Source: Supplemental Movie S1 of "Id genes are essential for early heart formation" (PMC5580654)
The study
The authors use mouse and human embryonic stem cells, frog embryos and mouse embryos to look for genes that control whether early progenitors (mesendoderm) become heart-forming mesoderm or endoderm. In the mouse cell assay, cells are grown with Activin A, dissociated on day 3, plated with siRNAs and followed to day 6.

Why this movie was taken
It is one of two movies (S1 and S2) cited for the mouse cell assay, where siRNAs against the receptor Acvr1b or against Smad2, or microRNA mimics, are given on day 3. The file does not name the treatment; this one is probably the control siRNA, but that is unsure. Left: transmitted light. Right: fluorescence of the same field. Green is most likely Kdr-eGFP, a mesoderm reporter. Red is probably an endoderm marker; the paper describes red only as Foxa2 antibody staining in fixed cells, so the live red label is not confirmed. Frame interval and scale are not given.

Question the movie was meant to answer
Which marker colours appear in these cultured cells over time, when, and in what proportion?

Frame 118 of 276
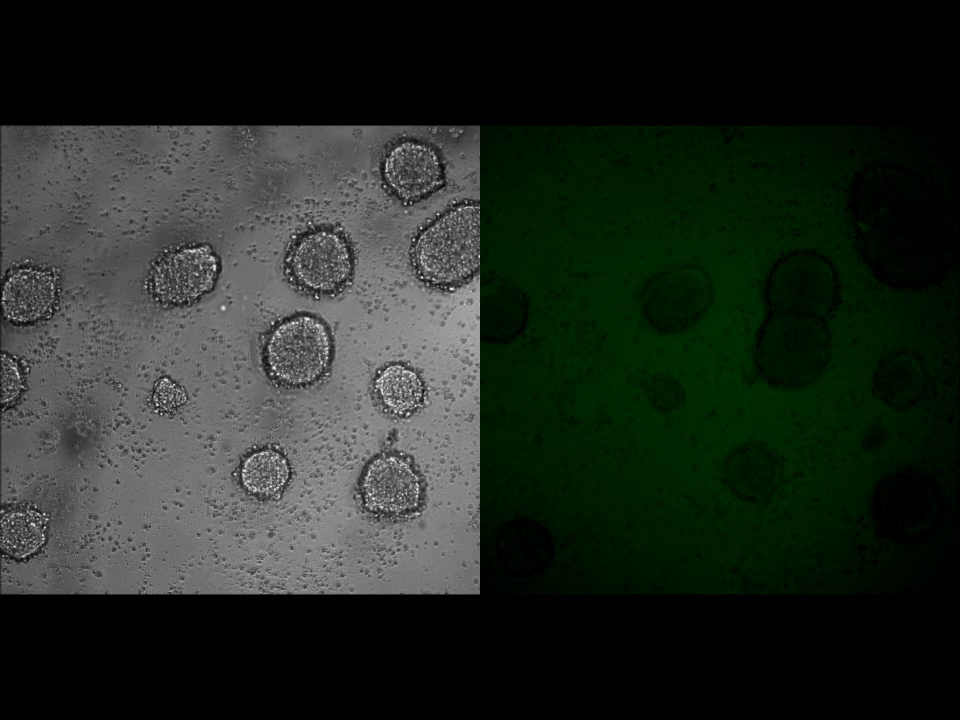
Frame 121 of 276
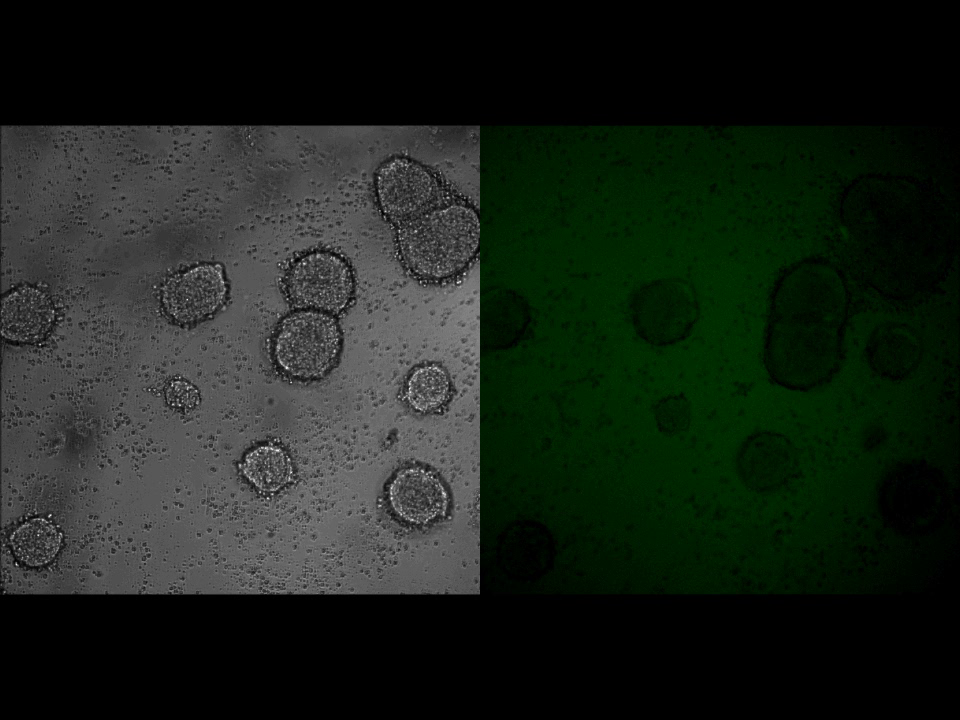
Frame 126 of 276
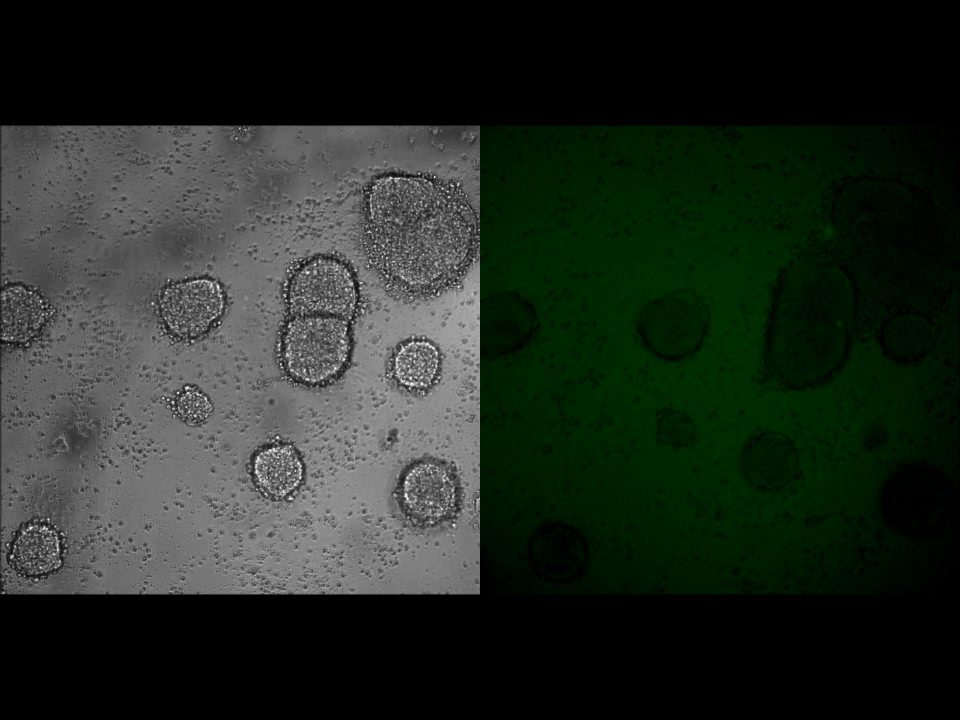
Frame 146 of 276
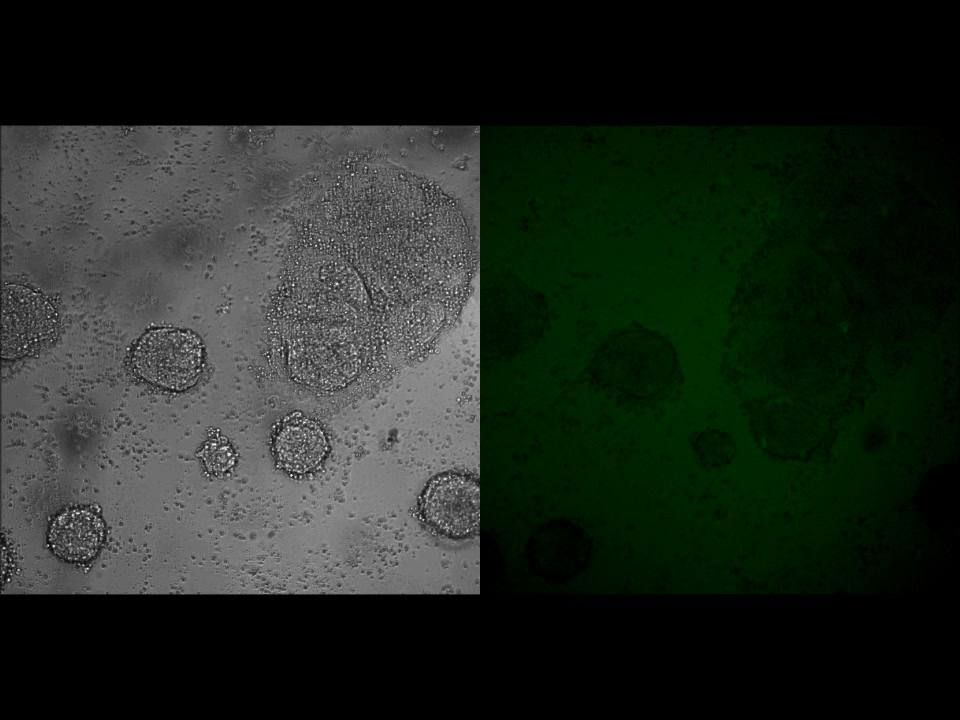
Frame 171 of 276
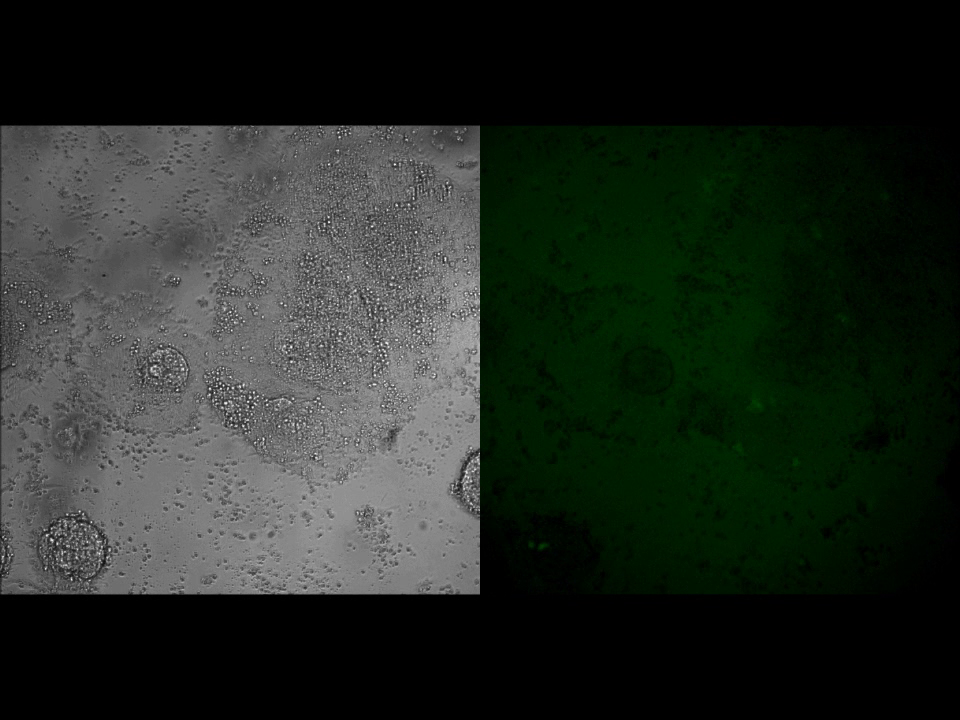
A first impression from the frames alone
Early Kdr-eGFP candidates repeatedly sit where two aggregates meet. In the frames, the rim point of the upper-right body brightens on the side facing the central pair. A second point sits at the end of the central seam. A later group appears along the line where the lower middle aggregate meets the sheet. Inference: newly joined surfaces may expose cells to different neighbours, lower local Activin/Nodal signalling, or rearranged junctions, which could permit the mesoderm reporter. Alternatives are that former surface cells are the responders and become trapped at joins, or chance, since spots are few. The lower-left aggregate also gains spots without a visible fusion, so a join is not strictly required.

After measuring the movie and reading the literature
Early green cells: no proven link to joins
In one probable control culture of mouse stem-cell clumps, three of seven early green (probable mesoderm-reporter) spots first appeared where clumps had joined, but four did not, and neither joins nor edges clearly beat chance with so few spots.

Mouse stem-cell aggregates in this probable control movie meet, fuse and flatten while a few green cells appear. The first reader proposed that the earliest green cells repeatedly sit where two aggregates meet. Three of seven spots did; four did not. The test for joins is borderline, my own alternative of a margin preference also failed its test, and no second control field is available.

Each image is held for five frames, so frames 116-171 hold about 12 independent images, and the fluorescence runs one to two acquisitions ahead of the transmitted panel. I therefore read joins from silhouettes in the green panel. One spot lies at the notch inside the upper-right body, whose two parts touched one acquisition earlier. One lies near the end of the central pair's seam. One lies where the lower-middle aggregate meets the sheet. All three exceed the strongest pre-onset halo at their peak.

Against the rule, the same lower-middle aggregate carries two spots on its free rim, one seen before or at contact. The brightest spot is in an aggregate with no clear fusion. Another, weak, has no clear seam. Three contacts show no clear new spot. With hand-drawn outlines, three of five spots at joins gives P = 0.02 to 0.14, depending on the distance and the null, for a pattern chosen after it was noticed. Five of seven lie within 12 pixels of an outer rim where 3.5 are expected (P = 0.22). Spots were picked by eye because halos defeated automatic counting.

In S2, probably siAcvr1b, the one fusion followed had no green at its seam, and green rose after flattening. This is weak evidence, as the treatment differs.

What is seen is a handful of persistent bright spots and their positions. That they are Kdr-eGFP is assumed. Lower Activin signalling or rearranged junctions were not measured; in human cells, junction disruption increased Activin response. The nearest work I opened shows peripheral Brachyury cells in confined mouse colonies, which these seven spots neither confirm nor contradict.

In the passages and figures I examined, the source paper shows scarce control green cells at day 6, not where they first arise. Searches found no report of onset at fusion seams. The spots are real; the rule linking them to joins is not shown. Sparse onset while clumps happen to be fusing is enough to explain them.

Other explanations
1. A general preference for aggregate margins, joins being made from margins (about 12%). For: 5 of 7 spots within 12 px of an outer rim; peripheral Brachyury cells are known in mouse ES colonies. Against: 3.5 of 7 expected by chance, P 0.22; B and C lie 17 and 37 px inside.
2. Join-induced reporter expression (about 10%). For: 3 of 7 spots at three joins; two appear within 1-2 acquisitions of contact. Against: 4 of 7 elsewhere, joins without spots, 0 of 1 S2 fusion. Lower Activin/Nodal signalling or junction change was not measured at all.
3. Already positive surface or loose cells trapped at notches (about 12%). For: A sits in a notch, then lies among loose cells outside the sheet; other bright patches travel with dark debris (about (20-40,120), frames 158-163). Against: B was not visible before its seam formed and stays there. Cells cannot be tracked at this interval.
4. Halo at notches or autofluorescent dying cells (about 6% for the whole set, higher for A and C). For: pre-onset halos reach 8-12, overlapping the onset values of five spots. Against: B, D, E and G persist for many acquisitions while the background falls from about 37 to 15, and green cells remain in the final still, including a group in the former lower-middle region.

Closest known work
Nearest: PMC6176930 (opened at passages). Mouse ES cells on micropatterns; Brachyury+ cells at the periphery of discs (mean 34.8 um from the edge) and tips of ellipses. Same: mesoderm-type minority cells and their position in dome-shaped mouse ES groups. Differs: Brachyury not Kdr, confined single colonies, no fusion, many colonies averaged. My 7 spots do not reproduce its edge preference significantly.
PMC9033300 (opened at passages): gastruloids; T-Brachyury cells at the periphery and around E-cadherin islands that become endoderm. Differs: Wnt-activated, no fusing aggregates.
PMC9867713 (opened at passages): human iPS cells; disrupted tight junctions allow BMP4/Activin sensing and Brachyury. It links disruption to MORE Activin response, opposite to the reader's lower-signalling idea. Differs: human monolayer, GPC4 knock-down.
PMC3121749 (abstract opening only): graded Nodal/Activin sets ES fate through phospho-Smad2.
Left as new: only the untested idea of onset at fusion seams. Searches (titles and abstracts of open papers) returned no report of it.

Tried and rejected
My own first reading, that early spots prefer aggregate margins, was tested and withdrawn: 5 of 7 within 12 px of the rim against 3.5 expected, P 0.22; within 8 px P 0.48; rank P 0.13. Automatic spot counting failed. Reading joins from the transmitted panel was rejected because the panels are 1-2 acquisitions out of step. Automatic tracking of F was dropped after frame 148 because it jumped to E; later positions were read by eye. The final still cannot test joins; in S1 green does not significantly avoid red (P 0.17), while in S2 it does (mean red 52.9 against null 74.3, SD 3.4; 0 of 500 shifts as low), as in Fig. 1C. "Not real" refers to the spatial rule, not to the spots.

